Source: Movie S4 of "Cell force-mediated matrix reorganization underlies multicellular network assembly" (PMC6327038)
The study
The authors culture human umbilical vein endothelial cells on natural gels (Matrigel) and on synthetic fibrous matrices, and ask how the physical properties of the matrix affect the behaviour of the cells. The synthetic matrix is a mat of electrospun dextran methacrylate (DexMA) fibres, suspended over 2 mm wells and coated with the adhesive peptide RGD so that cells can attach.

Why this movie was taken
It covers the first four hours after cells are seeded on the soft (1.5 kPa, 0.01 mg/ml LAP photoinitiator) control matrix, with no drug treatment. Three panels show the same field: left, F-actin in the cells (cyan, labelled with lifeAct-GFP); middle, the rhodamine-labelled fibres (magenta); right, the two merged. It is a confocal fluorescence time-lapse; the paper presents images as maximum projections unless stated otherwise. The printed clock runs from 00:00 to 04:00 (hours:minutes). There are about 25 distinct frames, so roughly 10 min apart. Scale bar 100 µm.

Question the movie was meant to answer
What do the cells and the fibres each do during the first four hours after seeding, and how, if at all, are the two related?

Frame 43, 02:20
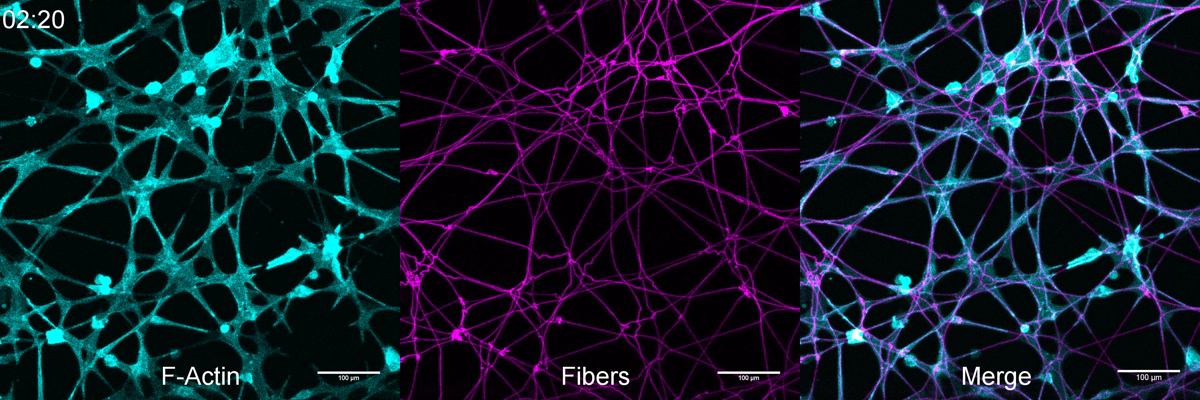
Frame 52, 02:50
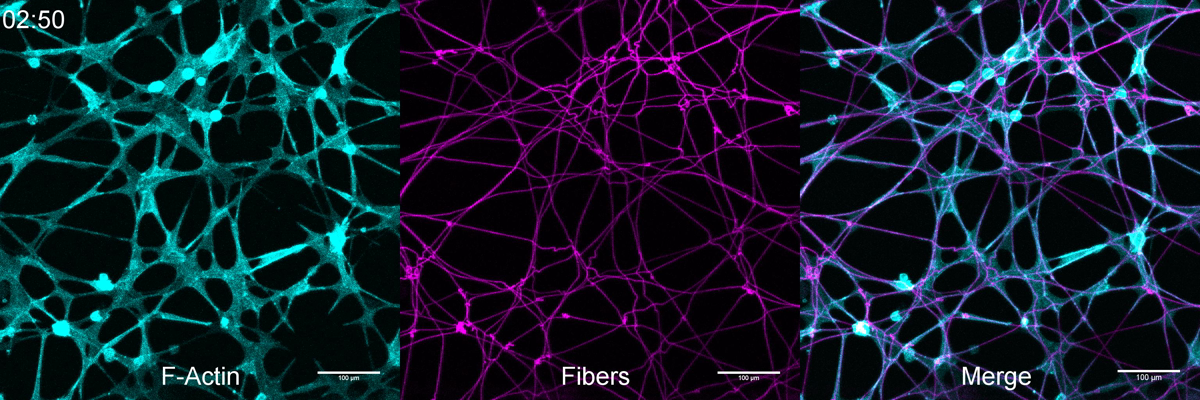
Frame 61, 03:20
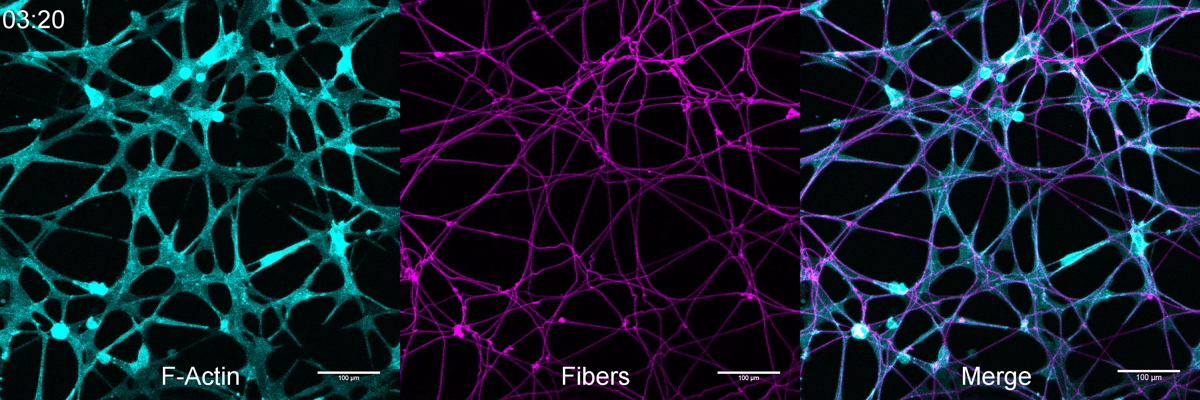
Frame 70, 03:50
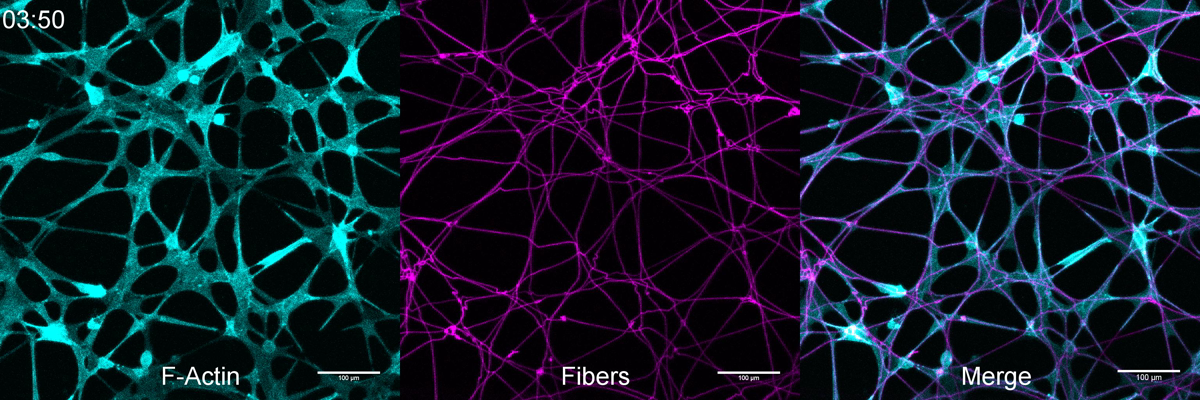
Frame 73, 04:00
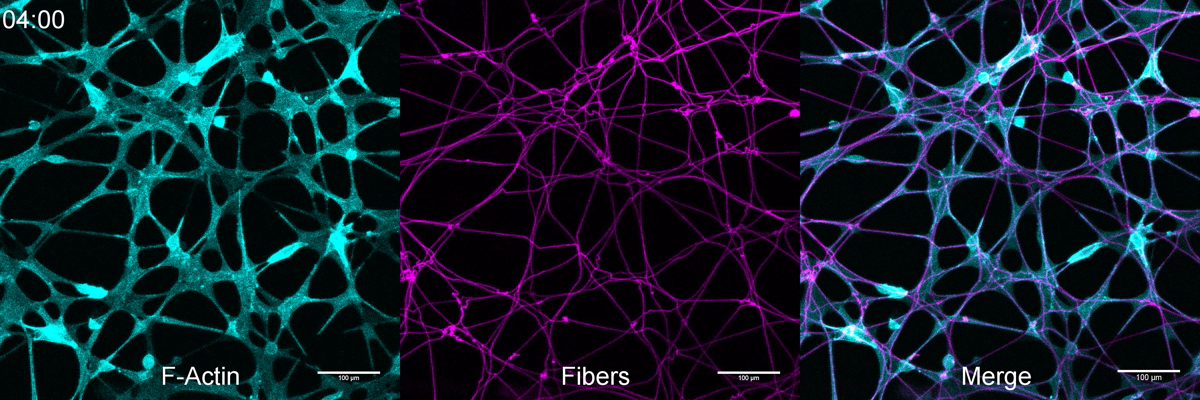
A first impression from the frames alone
One cell reversibly gathers and pays out its own fibres as it changes length. Seen: two fibres are crimped under the compact cell to 02:10. They run straight as the cell lengthens to about 100 µm by 02:30. At least one crimps again, and nearby fibres move in from both ends, when the cell shortens to about 65 µm at 04:00. Known: actomyosin pulls through integrin adhesions. Inference: the adhesions hold the fibre throughout, so stored fibre length tracks cell length in both directions. Gathered fibre would then be a reversible reserve that a cell can release to bridge a gap, and not only permanent remodelling. The re-spreading star-shaped and lower-left cells show weaker versions of the same coupling.

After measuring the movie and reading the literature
One cell crumples and straightens its fibres
One blood-vessel cell crumpled the fibres under it when short and left them straight when long, twice over, but when it later rounded up the fibres stayed straight, so cell length alone does not set how much fibre is gathered.

Endothelial cells on a soft suspended fibre mat pull fibres in beneath themselves; the paper reports this and calls it permanent. Does a cell also give fibre back, and does what it holds follow its length? The evidence is one cell in one field, and no test of force or adhesion could be made on it.

What is seen. The bright cell near the right edge gathers two fibres into loops from about 40 min. Between 130 and 150 min it lengthens from 33 to 98 um and they straighten; at 240 min it is 62 um long and one is wavy again. Movie S3 is the same recording continued, so not a repeat, but it completes a second cycle: 46 um and crimped at 250 min, 85 um and straight at 260. Over 90-290 min length and fibre crowding move oppositely (rho -0.83, range -0.92 to -0.79 under jittered measurement), and none of 168 boxes elsewhere follows the cell so closely.

Then the relation breaks. From 290 to 300 min the cell shortens by about 37 um, yet the flanking crossings move apart by about 15 um and the fibre straightens. The cell stays mostly compact to 380 min on straight fibres, with no correlation (rho about -0.05). Stored fibre is therefore not set by cell length alone.

What is inferred. A contest between the cell's pull and tension in the mat explains both phases: grip makes slack, spreading or letting go lets the mat spring back. But the letting-go rests on one event, crossings later drift in again without crimping, and at 10 min steps neighbours could be doing the pulling. A fibre held throughout fits only to 290 min, and even then the total fibre signal between crossings falls.

How general. Not shown. Of 24 large length changes inspected in about 10 cells, 4 came with an evident fibre change: 3 in this cell, 1 in the lower-left cell, which unfolds a knot one way, and whose knot had begun to loosen before it spread. A field-wide test was null. Poor masks limit both.

What is known. The same laboratory showed fibroblasts storing deformation in such fibres and recoiling when adhesions fail, and endothelial cells gathering fibre while unspread. Figs 2-5 hold only sparse stills or summed displacement; supplementary images could not be seen. What is left as new is narrow: one endothelial cell gathering and releasing the same fibres twice, in place.

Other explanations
1. First reader: adhesions hold the fibre throughout, so stored length follows cell length in both directions. For: 90-290 min correlations; rhodamine under the cell varies less (about 7-10 at most times, but 12-16 at 150-170) than its 3x length change. Against: total rhodamine between crossings falls 16.0 to 10.2 from 130 to 180 min, so fibre leaves the span or the neighbour's crimps clear; and at 300-380 min the cell is mostly 24-52 um (74 by mask at 330) on straight fibres, rho -0.06, n = 9. As an unbroken rule for this cell it is refuted; as the mechanism during 90-290 min, about 25%.
2. Neighbours stretch the cell and fibre. For: a neighbour sits on the right crossing and its own crimped segment straightens at 160-180 min. Against: re-crimping confined to this span at 240-250 min. About 25%; not separable from the best explanation with these data, and the two overlap.
3. Drift, bleaching, depth artefact. Against: local, in both directions, loops resolved. Below 5%.
4. A rule for endothelial cells in general: not supported. Step correlation of length and fibre signal is -0.04 (S3 0:30-4:00, this cell excluded), +0.05 later, +0.17 and +0.10 in S5. Of 47 large one-step length changes at 60-430 min, I inspected the first 24 by eye, unblinded: 4 show an evident fibre change in step, 3 from this cell and 1 from the lower-left cell. Many of the other 20 are mask changes (merging neighbours, thin arms), so this does not exclude a rule either.

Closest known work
Nearest: PMC6414652 (passages opened), same laboratory. NIH3T3 cells in deformable DexMA fibres go through a prolonged extension/contraction phase, recruit fibres to the body and store elastic energy; apparent adhesion failure then gives sudden recoil. Same: stored deformation released by a living cell, and release through loss of adhesion. Left as new: an endothelial cell on a sparse suspended mat, staying in place, gathering and releasing the same fibres twice. 
PMC10797481 (passages opened), same laboratory: endothelial cells on soft matrices stay unspread for about 4 h while recruiting fibres beneath the body. Passages read do not describe unfolding on spreading; its movies were not seen. 
PMC6478854 (passages opened): contracting fibroblasts compact and buckle collagen; no paying out in passages read. 
PMC11244807 and PMC6946139: openings only, not opened; a model of compressive instability, and matrix displacement with growing and retracting endothelial protrusions. The second could be closer than I can judge.

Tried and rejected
Not runnable here: blebbistatin during the crimped phase, adhesion or myosin reporters, finer time steps, depth stacks. 
Ran and went against a wider claim: field-wide length-fibre correlation, null; inspection of 24 length changes, 4 with a fibre change, 2 cells; coupling at 300-380 min, absent; conservation of fibre between crossings, not met. 
Lower-left cell: bright fibre pixels fall 100 to 52 as cell area rises 252 to 690 px (210-270 min), but they had already fallen 131 to 100 at 130-210 min with the cell compact, so only part of the loss goes with spreading. 
Star cell: fibres loosen from 70 to 180 min, but cells overlap and nothing reverses; not counted. 
Fate of the focal cell: compact to about 390 min, not separable by 420-450 min; division or death undecided.

